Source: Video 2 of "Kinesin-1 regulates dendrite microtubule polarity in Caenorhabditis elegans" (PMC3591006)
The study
The authors examine how microtubules are oriented in the axon and dendrite of identified bipolar neurons in living worms, using tagged motors and a tagged plus-end-tracking protein, and compare wild type with motor mutants.

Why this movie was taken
It is the wild-type dendrite recording for DA9, a motor neuron whose cell body lies ventrally and whose dendrite runs anteriorly along the ventral nerve cord. DA9 expresses EBP-2::GFP, the worm EB1, which binds transiently to the growing plus-ends of microtubules, so moving spots mark growing ends. L4 worms were mounted on agarose, anaesthetised with levamisole and imaged with a 63× objective. Single panel, one channel, shown as dark signal on a light background (judged from the frames). The cell body is to the left. 200 frames; the methods give 8 frames per second over 25 s; caption says displayed at 10× speed. No scale bar or clock.

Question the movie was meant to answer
Do EBP-2::GFP spots move in the DA9 dendrite of a wild-type worm, and in which direction relative to the cell body?

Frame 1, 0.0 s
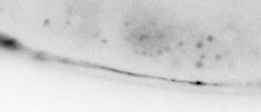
DA9 is a bipolar motor neuron. Its cell body, the strongly labelled mass at the posterior end of the view, sends a thin dendrite anteriorly along the ventral nerve cord; its axon is not identifiable here. Microtubules in the dendrite serve as tracks, with kinesins mostly walking toward plus-ends and dynein toward minus-ends, so their orientation helps decide which cargo enters. Each microtubule end switches between growth and shrinkage, and EBP-2 concentrates only on a growing plus-end, exchanging quickly with a soluble pool. A comet moving toward the cell body would therefore reveal a plus-end pointing inward, and one moving away a plus-end pointing outward. In other systems, axons are largely plus-end-out, whereas dendrites are mixed in vertebrates and mostly minus-end-out in flies.

EBP-2::GFP fills the cell body and outlines the dendrite, probably including much unbound protein. An intense focus sits far along the dendrite with a fainter one on its cell-body side; either could be one or more growing ends, or a static accumulation in a swelling. The dendrite near the cell body is blurred by defocus, so comets could be missed there. Round granules outside it are probably autofluorescent gut granules. One frame cannot show growth or direction.

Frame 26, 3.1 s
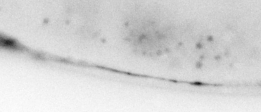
DA9 shows no clear travelling comet in these three seconds, so the direction of plus-end growth in this dendrite is still open. The intense EBP-2 focus keeps its place along the dendrite, changing only slightly in shape. A single end growing steadily would have left that spot, so this now favours a persistent pool: probably EBP-2 gathered in a swelling, or many short-lived ends turning over there, with individual molecules exchanging even while the focus stays put.

The fainter focus on its cell-body side is less stable. It stretches into a short streak, shifts slightly toward the cell body, then is strongest at its outer end by 3.1 s. A growing end, or two overlapping ends, could do this, but the reversal is small, and slight movement of the worm adds to it. A spot midway along the dendrite becomes a little more compact without clear travel. Silence elsewhere does not mean absent microtubules, since stable or shrinking ends do not carry EBP-2 comets.

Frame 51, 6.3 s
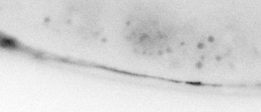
The first directional change in the DA9 dendrite points toward the cell body: EBP-2 spreads out of the intense focus on its inner side. The focus looks two-lobed by 4.1 s. From about 4.8 s a faint inner tail lengthens and strengthens, until by 6.3 s the focus is a streak whose outer end has hardly moved. The gut granules drift slightly the other way, so worm movement does not explain it. Most simply, one or more plus-ends are growing inward from this site, as expected for minus-end-out microtubules. No comet has separated from the focus yet, so redistribution of pooled EBP-2 remains possible.

Two weaker changes also run inward, against the drift. The mid-dendrite spot shifts toward the cell body after about 5 s as it fades and broadens, and a very faint spot well beyond the focus, visible from about 4 s, edges inward. Either could be a short growth event, or one spot fading beside another that strengthens. The fainter focus on the cell-body side instead shifts slightly outward and dims, only partly explained by the drift; it could be a short outward growth or a fading end.

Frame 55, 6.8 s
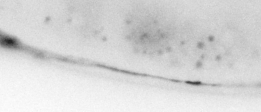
The EBP-2 streak in the DA9 dendrite persists over this half second but makes no clear further advance toward the cell body. Its inner end holds nearly the same place while its inner part stays strongly labelled, so the EBP-2 that spread inward has not fallen back into the original focus. That fits growing plus-ends still carrying EBP-2, but it fits a redistributed pool just as well, because no comet has separated. The pause is weak evidence that growth stopped: EB1 comets in worm neurons typically move at tenths of a micrometre per second, so half a second of growth would be near the resolution limit.

The fainter focus on the cell-body side remains dim and does not travel. The cell body, proximal dendrite and gut granules shift slightly together, so the change near the cell body is worm movement rather than EBP-2 transport. Inward growth remains the favoured but unproven reading.

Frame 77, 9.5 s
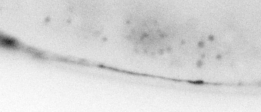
The intense focus in the DA9 dendrite now gives weaker support for inward growth: EBP-2 leaves the inner half of its streak without any comet separating toward the cell body. The streak is almost unchanged until about 8.2 s. Its inner part then thins and fades, and by 9.5 s most signal is back at the outer end, which has shifted slightly outward, more than the gut granules have. Inward-growing ends may have stopped and lost EBP-2, since EB1 leaves within seconds once growth ends, but a pooled accumulation that stretched and recoiled fits equally well.

Beyond the focus, the very faint spot edges farther toward the cell body until about 8 s, against the drift, then strengthens and stays put. This may be a plus-end that grew inward and stalled, although the spot broadens on the way, so one spot fading beside a strengthening fixed one is also possible.

Nearer the cell body, where the dendrite comes into sharp focus, a compact EBP-2 spot builds up from about 8.2 s and is distinct by 9.0 s. It is probably a plus-end beginning to grow, or one rising into focus. It has barely moved, so it does not yet reveal polarity; its next displacement is the useful test.

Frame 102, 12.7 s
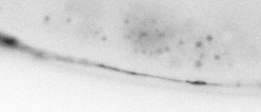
The DA9 dendrite still shows no comet travelling a clear distance in either direction. The compact EBP-2 spot nearer the cell body fails the test set earlier: it holds its place for three seconds and becomes weaker and less distinct. A steadily growing plus-end should have moved by now, so this was probably a brief, stalled growth attempt or EBP-2 held at a fixed site.

Farther out, mid-dendrite, a second spot appears by about 10.1 s and strengthens. It may creep slightly outward while the gut granules drift toward the cell body, but the shift is too small to establish polarity. It could be a newly growing end or one coming into focus.

The intense focus lengthens at both ends. Drift could account for much of the inner extension, but not the outer one. Growth in both directions, or spreading of a local EBP-2 pool, would explain this better than inward growth alone.

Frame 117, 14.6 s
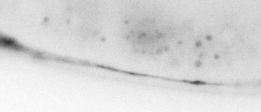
The DA9 dendrite again shows EBP-2 extending toward the cell body from the intense focus, as inward-growing plus-ends would produce. The focus first tightens, then from about 13.6 s a thin, weak tail lengthens from its inner side while the core and outer end stay nearly in place. The gut granules drift the same way, but by less than the tail advances. This is the second inward extension from this site, and the outward spread noted at 12.7 s does not continue, so the balance tips modestly back toward minus-end-out microtubules. No comet has separated, however, and the first extension was later lost, so a reshaping pool remains possible.

Nearer the cell body, the compact spot blends into a more even streak whose inner edge shifts little beyond the drift. The mid-dendrite spot gains a faint outer tail without its centre moving, which weakens the earlier hint of outward creep. Neither establishes polarity. The changes at the cell body follow slight worm movement and defocus.

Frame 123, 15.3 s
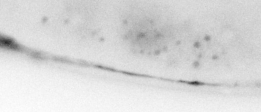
DA9 now gives its best evidence so far for plus-ends growing toward the cell body: the EBP-2 tail on the inner side of the intense focus gathers into a small spot at its leading tip. The tail advances steadily, and by 15.2 to 15.3 s its tip is more compact and strongly labelled, with a paler stretch between it and the core. The core moves toward the cell body only as far as the gut granules do, whereas the tip moves roughly twice as far, so worm drift does not account for it. A recoiling or spreading pool would less readily make a distinct leading spot, so a growing, inward-pointing plus-end is now the better explanation. The spot is still joined to the focus, and clean separation would settle it.

The mid-dendrite spot becomes more drawn out, and the streak nearer the cell body shifts mostly with the drift. Neither shows a clear direction of growth.

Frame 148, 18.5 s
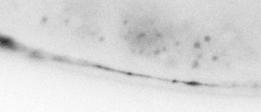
The DA9 dendrite now shows a plus-end growing toward the cell body: the leading EBP-2 spot pulls away from the intense focus as a distinct comet. It condenses from the tip of a tail into a compact spot by about 17.5 s and keeps moving inward until 18.5 s. The outer dendrite itself slides inward until about 17 s, carrying along both the focus and the fixed faint spot beyond it, although the gut granules end almost where they began. That slide covers less than half of the comet's displacement. The gap between comet and focus widens fairly steadily, which neither worm movement nor recoil explains. Only weak signal bridges it, which largely meets the separation test. At least one microtubule here is therefore probably minus-end-out; sliding of a whole microtubule is less likely but not excluded. The persistent focus may be a site where ends repeatedly start growing, though the movie does not show nucleation.

Mid-dendrite, EBP-2 gathers into a sharp spot at the inner end of the existing streak by 18.0 to 18.5 s. This may be another end starting to grow, but it has not yet travelled, so its direction remains open.

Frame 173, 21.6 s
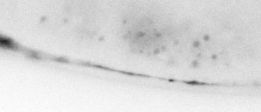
The DA9 dendrite now shows a second plus-end probably growing toward the cell body, this one approaching the intense focus from its outer side. A faint EBP-2 spot beyond the focus becomes distinct at about 19.5 s, strengthens and moves inward until it joins the outer edge by 21.1 to 21.6 s, travelling farther than the gut granules or the focus itself. Microtubules ending at the focus may therefore come from farther out along the dendrite, so it need not be only a site where growth starts.

The separated comet also keeps moving inward and stays compact. Measured against the focus and a fixed faint spot beyond it, it advances at a nearly constant rate throughout, because the granules and the dendrite do not drift exactly together. This supports sustained growth of a minus-end-out microtubule.

The mid-dendrite spot fades into a streak without travelling, so it was probably a brief growth attempt or local accumulation. Near the cell body, a blurred patch sharpens slightly outward, but defocus prevents a polarity reading there.

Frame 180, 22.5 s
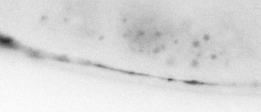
The separated plus-end in the DA9 dendrite keeps growing toward the cell body over this second at about its earlier rate. Its EBP-2 comet stays compact and advances while the gut granules, the intense focus and a fixed faint spot beyond it hardly move along the dendrite. The comet looks a little weaker by 22.5 s. A growing end about to slow would lose EBP-2 this way, but the dimming is small and a slight focus change could also cause it. The comet does not reverse, so the inward polarity already inferred still stands.

The second inward-moving spot stops at the outer edge of the intense focus and can still be picked out there at 22.5 s, as a small shoulder. Its end may have paused on reaching the focus, since nothing yet emerges on the inner side. The patch near the cell body softens without travelling and shifts with the worm, so it adds no evidence on polarity.

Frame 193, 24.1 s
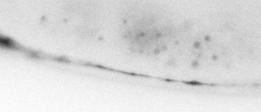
The separated plus-end in the DA9 dendrite resumes growing toward the cell body after a pause. Its EBP-2 comet nearly holds its place until about 23.4 s, then advances by 24.1 s while the gut granules and the intense focus shift slightly the other way, so worm drift would hide this movement rather than create it. The comet is weaker and more drawn out than before, but it still carries EBP-2 and does not reverse. Pausing and restarting would fit an end whose tubulin addition briefly slowed, and the renewed advance further supports a minus-end-out microtubule.

On the outer side of the focus, a faint EBP-2 spot becomes visible from about 23.6 s. It may be another growing end heading for the focus, as the earlier one did, but it has not clearly moved. The mid-dendrite spot sharpens and shifts outward slightly more than the granules do, which could be a short outward growth but is too small to establish polarity. The blurred patch near the cell body does not travel.

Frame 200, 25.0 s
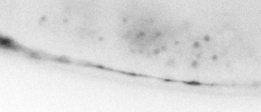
The separated plus-end in the DA9 dendrite makes no resolvable progress in this last second. Its EBP-2 comet shifts toward the cell body only about as far as the nearby gut granules, so the restart noted at 24.1 s was brief at best. The comet keeps its EBP-2, which suggests slow or paused growth rather than shrinkage. The faint spot on the outer side of the intense focus also moves no more than the drift, and the mid-dendrite spot softens in place, so neither adds polarity evidence.

Over the whole recording, one comet clearly moved toward the cell body, a second probably did, and a very faint spot far out may have done so early on. None travelled clearly outward, although the intense focus once spread outward and two spots made small outward shifts. This supports minus-end-out microtubules in this wild-type dendrite, though so few comets, and blur near the cell body, cannot exclude a plus-end-out minority. On such tracks dynein would carry cargo outward into the dendrite, while most kinesins would walk back toward the cell body.

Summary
DA9's microtubules are polar tracks, and their orientation helps decide which motors can bring cargo into the dendrite. EBP-2 gathers on an end only while it grows, so a travelling comet shows which way a plus-end points.

For the first 13 s, EBP-2 mostly changed within lasting accumulations. An intense focus extended toward the cell body at 4.8 to 6.3 s, but lost that extension by 9.5 s and then spread outward until about 12.5 s. Meanwhile a very faint spot far beyond it edged inward at about 4 to 8 s, possibly a growing end, and then stayed put. A second inward extension of the focus began at about 13.6 s, formed a leading spot by 15.3 s and separated as a comet by 18.5 s. This plus-end kept growing toward the cell body at a nearly constant rate until about 22.5 s, paused, advanced again at 23.4 to 24.1 s and ended nearly stationary, still carrying EBP-2. A second spot, from farther out, probably moved inward at 19.5 to 21.6 s and stopped at the outer edge of the focus. Other spots appeared, faded or sharpened with at most small shifts, in both directions. Slight worm movement shifted the dendrite, not always in step with the gut granules, so the focus and the fixed faint spot beyond it were the better reference late on.

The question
Yes: EBP-2 moves in this wild-type DA9 dendrite, and its clearest movement is toward the cell body. The best evidence is at 14.6 to 24.1 s, when the comet leaves the focus and gains on it by about the focus's own length; the spot reaching the focus at 19.5 to 21.6 s probably moves the same way. No comet clearly travels outward, although the outward spread of the focus and small outward shifts of the fainter focus and mid-dendrite spot are not explained. In the companion recording of a kinesin-1 (unc-116) mutant DA9 dendrite, by contrast, several spots travel away from the cell body. The movie answers direction clearly for one growing end, but only partly for the dendrite as a whole: comets are few, defocus hides the region near the cell body, and stable microtubules are invisible. Predominantly minus-end-out polarity is supported, and agrees with what is reported for wild-type DA9 [PMC12646758], but a plus-end-out minority is not excluded.

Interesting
1. The intense EBP-2 focus persists for all 25 s, emits an inward comet and probably receives another. It may be a swelling or a cluster of microtubule ends, possibly a nucleation site. Its persistence is clear; its nature is not. Similar stationary accumulations occur in the companion recordings of the kinesin-1 mutant DA9 dendrite and the wild-type PHC dendrite, so it is not peculiar to this neuron. The γ-tubulin complex has been seen near the tip of outgrowing DA9 dendrites, but not near the tip of mature PVD dendrites [PMC7375809]. Imaging EBP-2 with γ-tubulin and a membrane marker, plus photobleaching, would help separate these.

2. The comet pauses at 22.5 to 23.4 s close to where a fainter focus lay at the start, once drift is allowed for. Growing ends may stall repeatedly at a local obstacle or a tubulin-poor stretch. I have low confidence, from one comet. Longer kymographs, aligned to fixed landmarks, would show whether pauses cluster there.

3. Compact EBP-2 spots form nearer the cell body and mid-dendrite without travelling far (8.2 to 12.7 s and 18.0 to 25.0 s). They may be aborted growth, bound EBP-2 or focus changes. That they do not make sustained runs is fairly sure; the cause, and the direction of their small shifts, are uncertain. Fast z-stacks with labelled tubulin and a cytosolic marker could distinguish these.

